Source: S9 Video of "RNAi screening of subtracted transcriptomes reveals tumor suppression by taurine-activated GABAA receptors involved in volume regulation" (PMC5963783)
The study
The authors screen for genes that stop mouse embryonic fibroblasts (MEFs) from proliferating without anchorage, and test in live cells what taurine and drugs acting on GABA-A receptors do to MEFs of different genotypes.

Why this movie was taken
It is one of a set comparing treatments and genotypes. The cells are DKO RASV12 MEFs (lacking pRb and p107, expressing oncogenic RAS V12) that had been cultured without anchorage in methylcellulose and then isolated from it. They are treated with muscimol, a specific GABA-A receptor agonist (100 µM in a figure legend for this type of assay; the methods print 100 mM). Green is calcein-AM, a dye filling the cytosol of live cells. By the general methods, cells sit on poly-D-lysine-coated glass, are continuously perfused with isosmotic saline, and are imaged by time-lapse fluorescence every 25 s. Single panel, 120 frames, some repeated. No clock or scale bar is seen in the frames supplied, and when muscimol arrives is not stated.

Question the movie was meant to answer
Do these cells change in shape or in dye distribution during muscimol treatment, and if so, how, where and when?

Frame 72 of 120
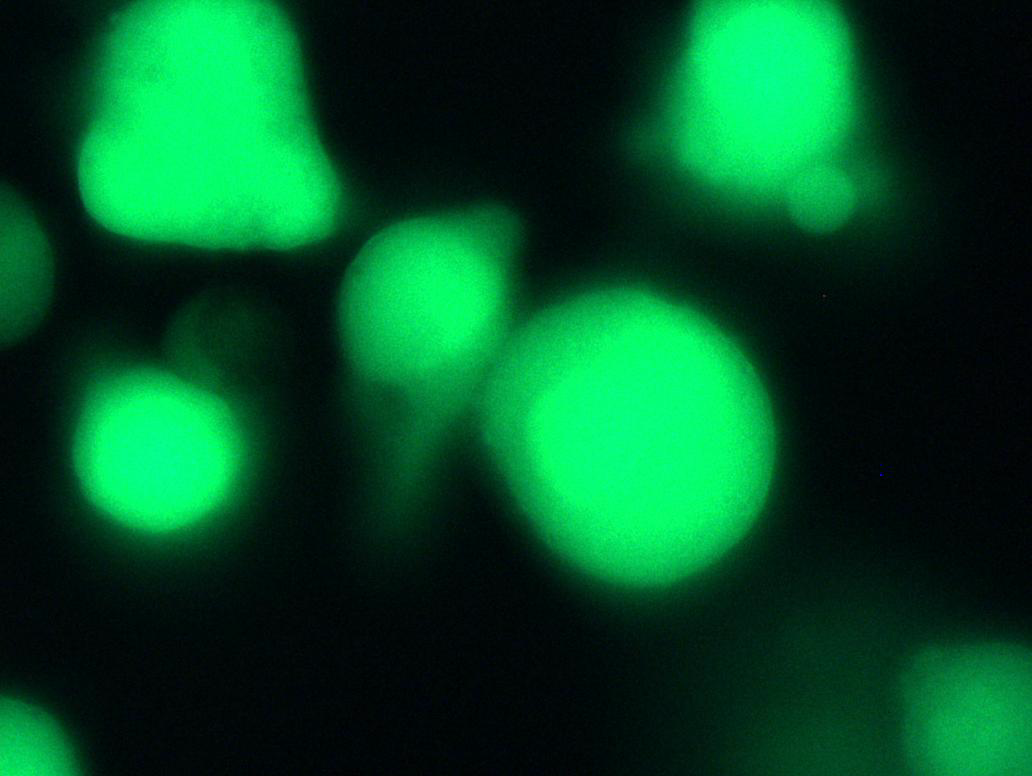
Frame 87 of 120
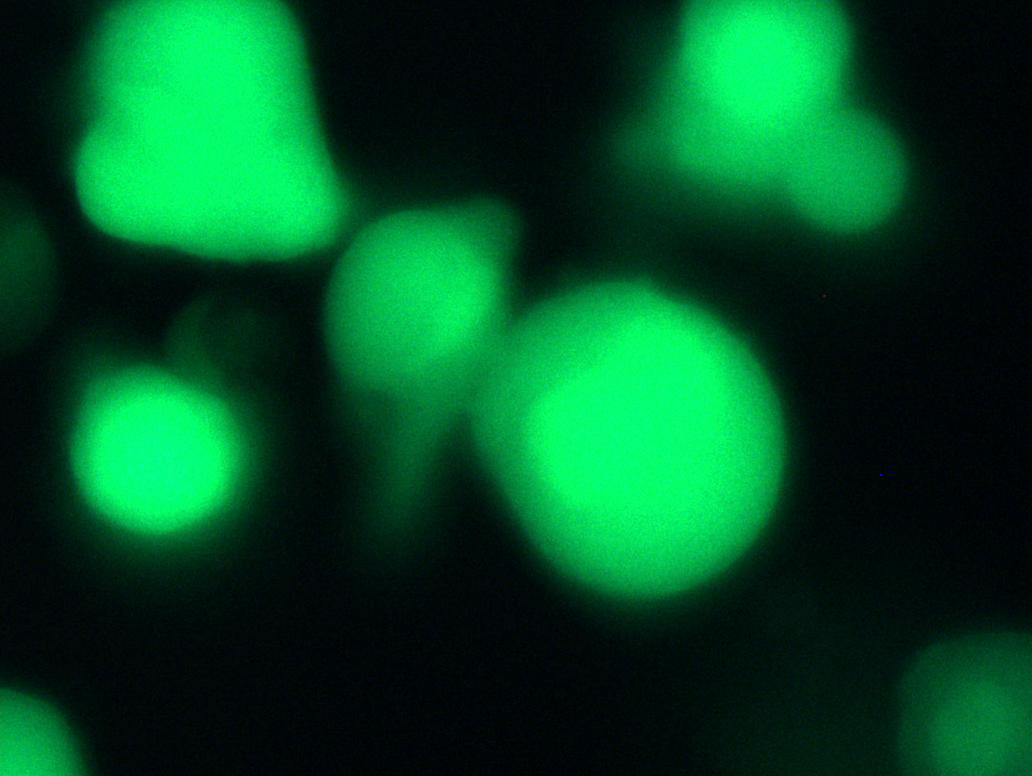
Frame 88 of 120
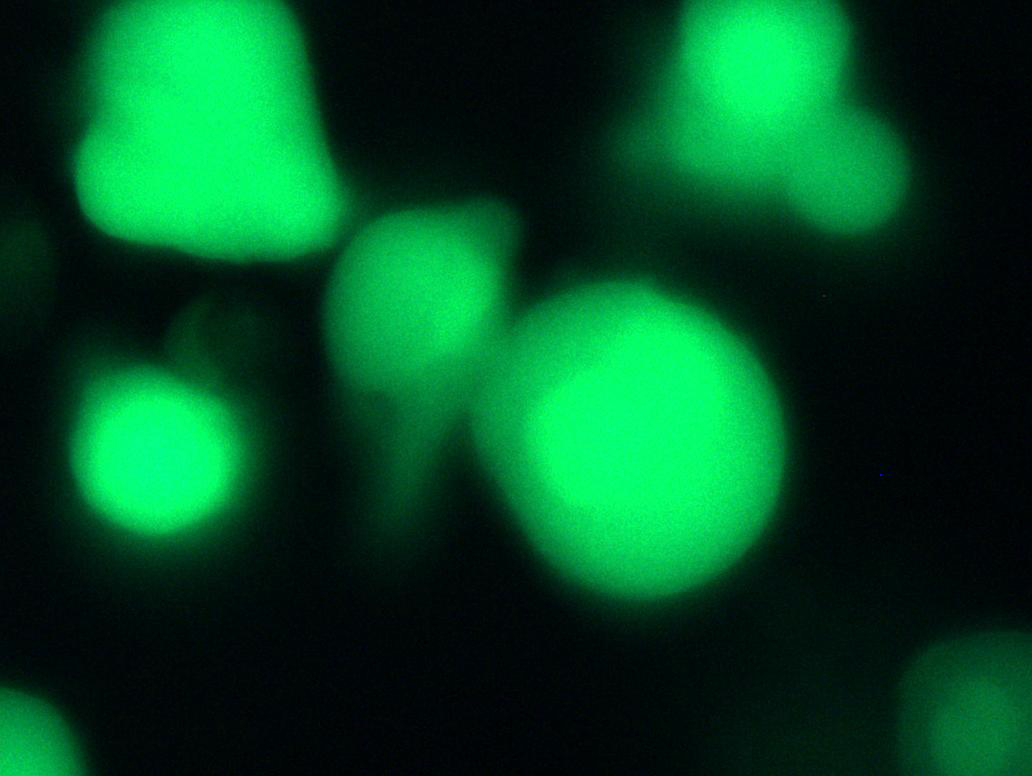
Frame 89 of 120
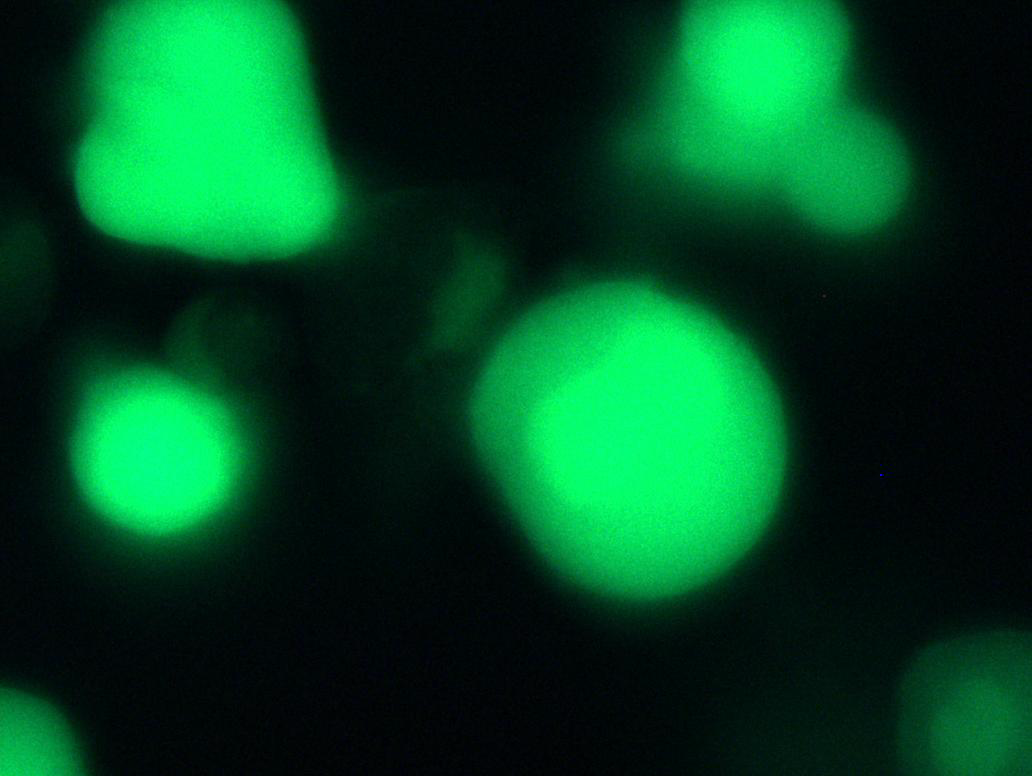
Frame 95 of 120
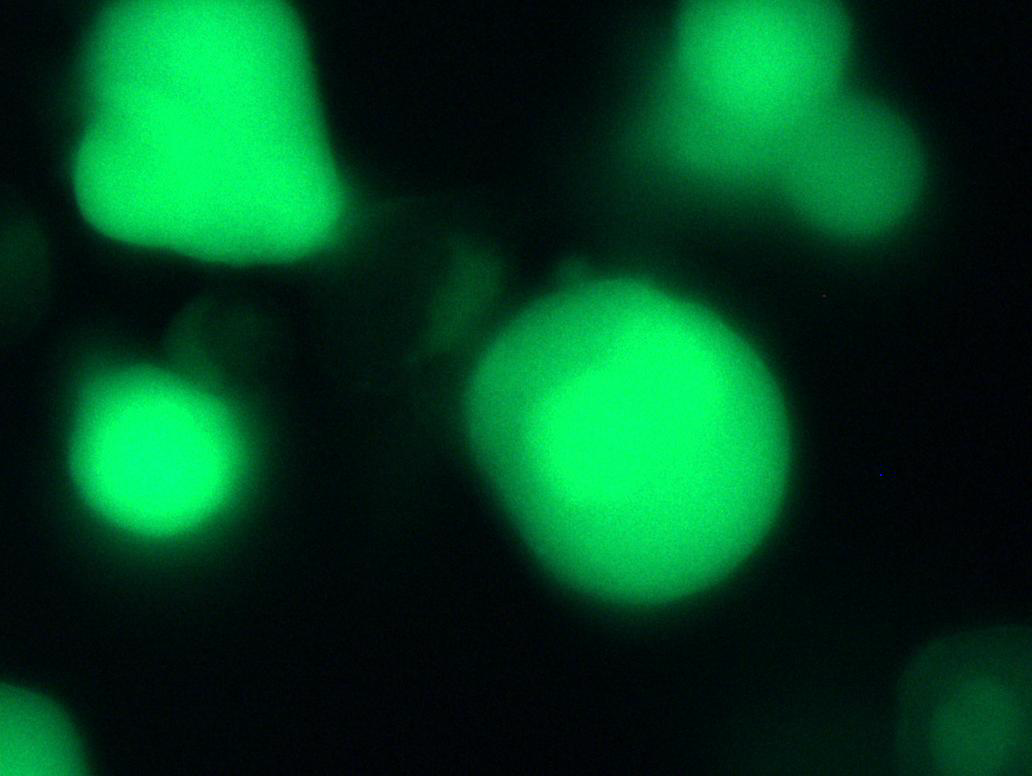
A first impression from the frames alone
Gradual swelling or ballooning followed by one-step emptying, cell by cell, in isosmotic perfusion. Seen: the large and central cells widen by several percent and dim. The blebbing cell balloons. The central cell then empties at frame 89, the blebbing cell at about 99 and the large cell at 100, while neighbours stay bright. The large cell leaves a faint round shell of similar width, so it did not collapse or detach. Known: calcein is lost when the plasma membrane becomes permeable, and GABA-A receptors conduct chloride. Inference: the cells gain osmolyte and water, fail to correct their volume and lyse. Lysis from an agonist of a chloride channel would be unusual outside neurons, but drug arrival is unmarked and light damage is not excluded in this movie.

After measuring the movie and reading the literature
Rounded cells swell, then suddenly empty of dye
In a movie of mouse cells given a GABA-receptor drug, two of eight cells in view slowly swell and then lose most of their dye within one frame interval, as if the outer membrane had given way, but whether the drug, the light or general stress caused it was not tested.

What was not tested comes first. No listed movie shows these non-adherent cells without an agonist or with a receptor blocker, no dead-cell dye was used and nothing was imaged in 3D. Cause and membrane rupture are therefore inference.

Calcein stays in a cell only while its plasma membrane is intact, so sudden loss from one cell is informative. Of eight bodies in view, two (central and large) measurably widen and then empty in one step. A third (top right) empties over about five frames, mainly at 99, and its ballooning is seen by eye only. Three border cells fade gradually, and two stay bright until the closing global fade.

Focus jumps several times, so size was compared only within constant-focus stretches. From frame 72 to 95 the large cell's radius grew 9.8%, although its area grew only 6.5% by frame 88 and includes neighbour glare. The central cell's area grew 14% from 72 to 88 with flat total signal; clipping hides some early dye, but in the nearly unclipped stretch 80-88 area still rose 5.5% while signal fell 0.8%. Dilution by water uptake is the simplest reading. The lower-left neighbour's radius was flat, while the top-left cell grew about 8% and never emptied, so swelling did not always end in emptying.

The central cell lost about 70% of its integrated signal from 88 to 89, and the large cell's rim fell from about 118 to 18 at 100. Neighbours did not drop, excluding a lamp step. A shell with two nucleus-like bodies stayed in place, excluding detachment.

This is best read as oncosis: swelling, then permeabilisation, for these two cells. The full sequence appears in none of five other movies opened. S8 (taurine, same cells) has one cell that empties in one step without prior widening. In hypo-osmotic S1, blebs vanish between frames while cell bodies dim slowly. S3, the other muscimol movie, shows no emptying step; nor do S6 and S10. S10's survival at similar brightness is weak evidence against light damage alone.

The paper plots only the percentage of responding cells (Fig 5E), and the passages found do not mention emptying or death. Swelling, blebbing and rupture is the known course of oncosis (PMC3513597); muscimol even protects macrophages from rupture (PMC10556065). What remains is a caution: at least two cells in this movie probably die, and a count of protruding cells would not show it.

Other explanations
(1) Muscimol through GABA-A receptors drives swelling and lysis: about 0.2. For: the text says these cells induce GABRA5/B3 and respond by protrusions (about 87% in Fig 5E); no emptying in S10, whose cells lack the induction. Against: no arrival mark or blocker control; S3, the other muscimol movie, shows no emptying step; chloride conductance alone gives sustained swelling only with cation entry (established physiology; compare); muscimol protects other cells from rupture. Untested.
(2) Light or dye damage alone: part of the preferred account, not separable. S10 is weak evidence against.
(3) Accidental hypo-osmotic perfusion: about 0.1. For: S1 has swollen blebs that vanish between frames. Against: S1 cell bodies dim over several frames, and the lower-left cell's radius here stayed flat. Untested: osmolarity is not recorded.
(4) Focus or lamp artefact: under 0.05. Cell-specific loss; neighbours unchanged at 99-100.
(5) Detachment: under 0.03. Shell and nuclei remain in place.

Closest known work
Nearest opened: PMC3513597, review of oncosis: Na+ entry with Cl- and water following, volume increase, blebs, membrane rupture. Same sequence; triggers there are ATP depletion and oxidative stress. Left as new: only that this course is seen in 2 of 8 fibroblasts in a movie labelled muscimol, with the cause unknown.
PMC10556065 (opened): about 1 mM muscimol PREVENTS membrane rupture in pyroptotic and post-apoptotic macrophages, blocking NINJ1 oligomerisation independently of GABA-A receptors. Same drug and end point, opposite direction, other cells, higher dose.
PMC11567556 (opened): phototoxicity in live organoid imaging; names blebbing and cell death as signs. No calcein or swelling-rupture time course in the passages read.
PMC7835517 (abstract opening only): sustained normotonic swelling tied to necrotic death.
PMC10471688 (abstract opening only): SLC26A11 chloride entry in oncotic neuronal death.
No paper found in these searches describes lysis of fibroblasts by a GABA-A agonist.

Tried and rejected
Whole-movie radius comparison: rejected, because focus alone changes it (large cell 119.8 -> 114.0 px, frames 16 to 24). Top-right balloon radius: two circle fits unstable, none claimed. Isotropic swelling of the central cell: its centre spot dimmed 7% (167 -> 156) where 14% more area predicts about 12% for conserved dye in a uniformly thinning-free sphere, so a simple sphere model is not confirmed. Puff of released dye: background near top right rose 9.8 -> 12.5 at frame 99 and fell to 4.1 at 100, but glare confounds it. Detector hits at 24 and 63 coincide with focus changes; 47 is the first lobe loss; S10 hits at 114-115 are an image shift. My first report said S1 showed no one-step loss; corrected, since the detector did flag blebs at 34 and 35. Lobe shedding as protection: dropped, the top-right cell lost a lobe at 47 and still emptied.

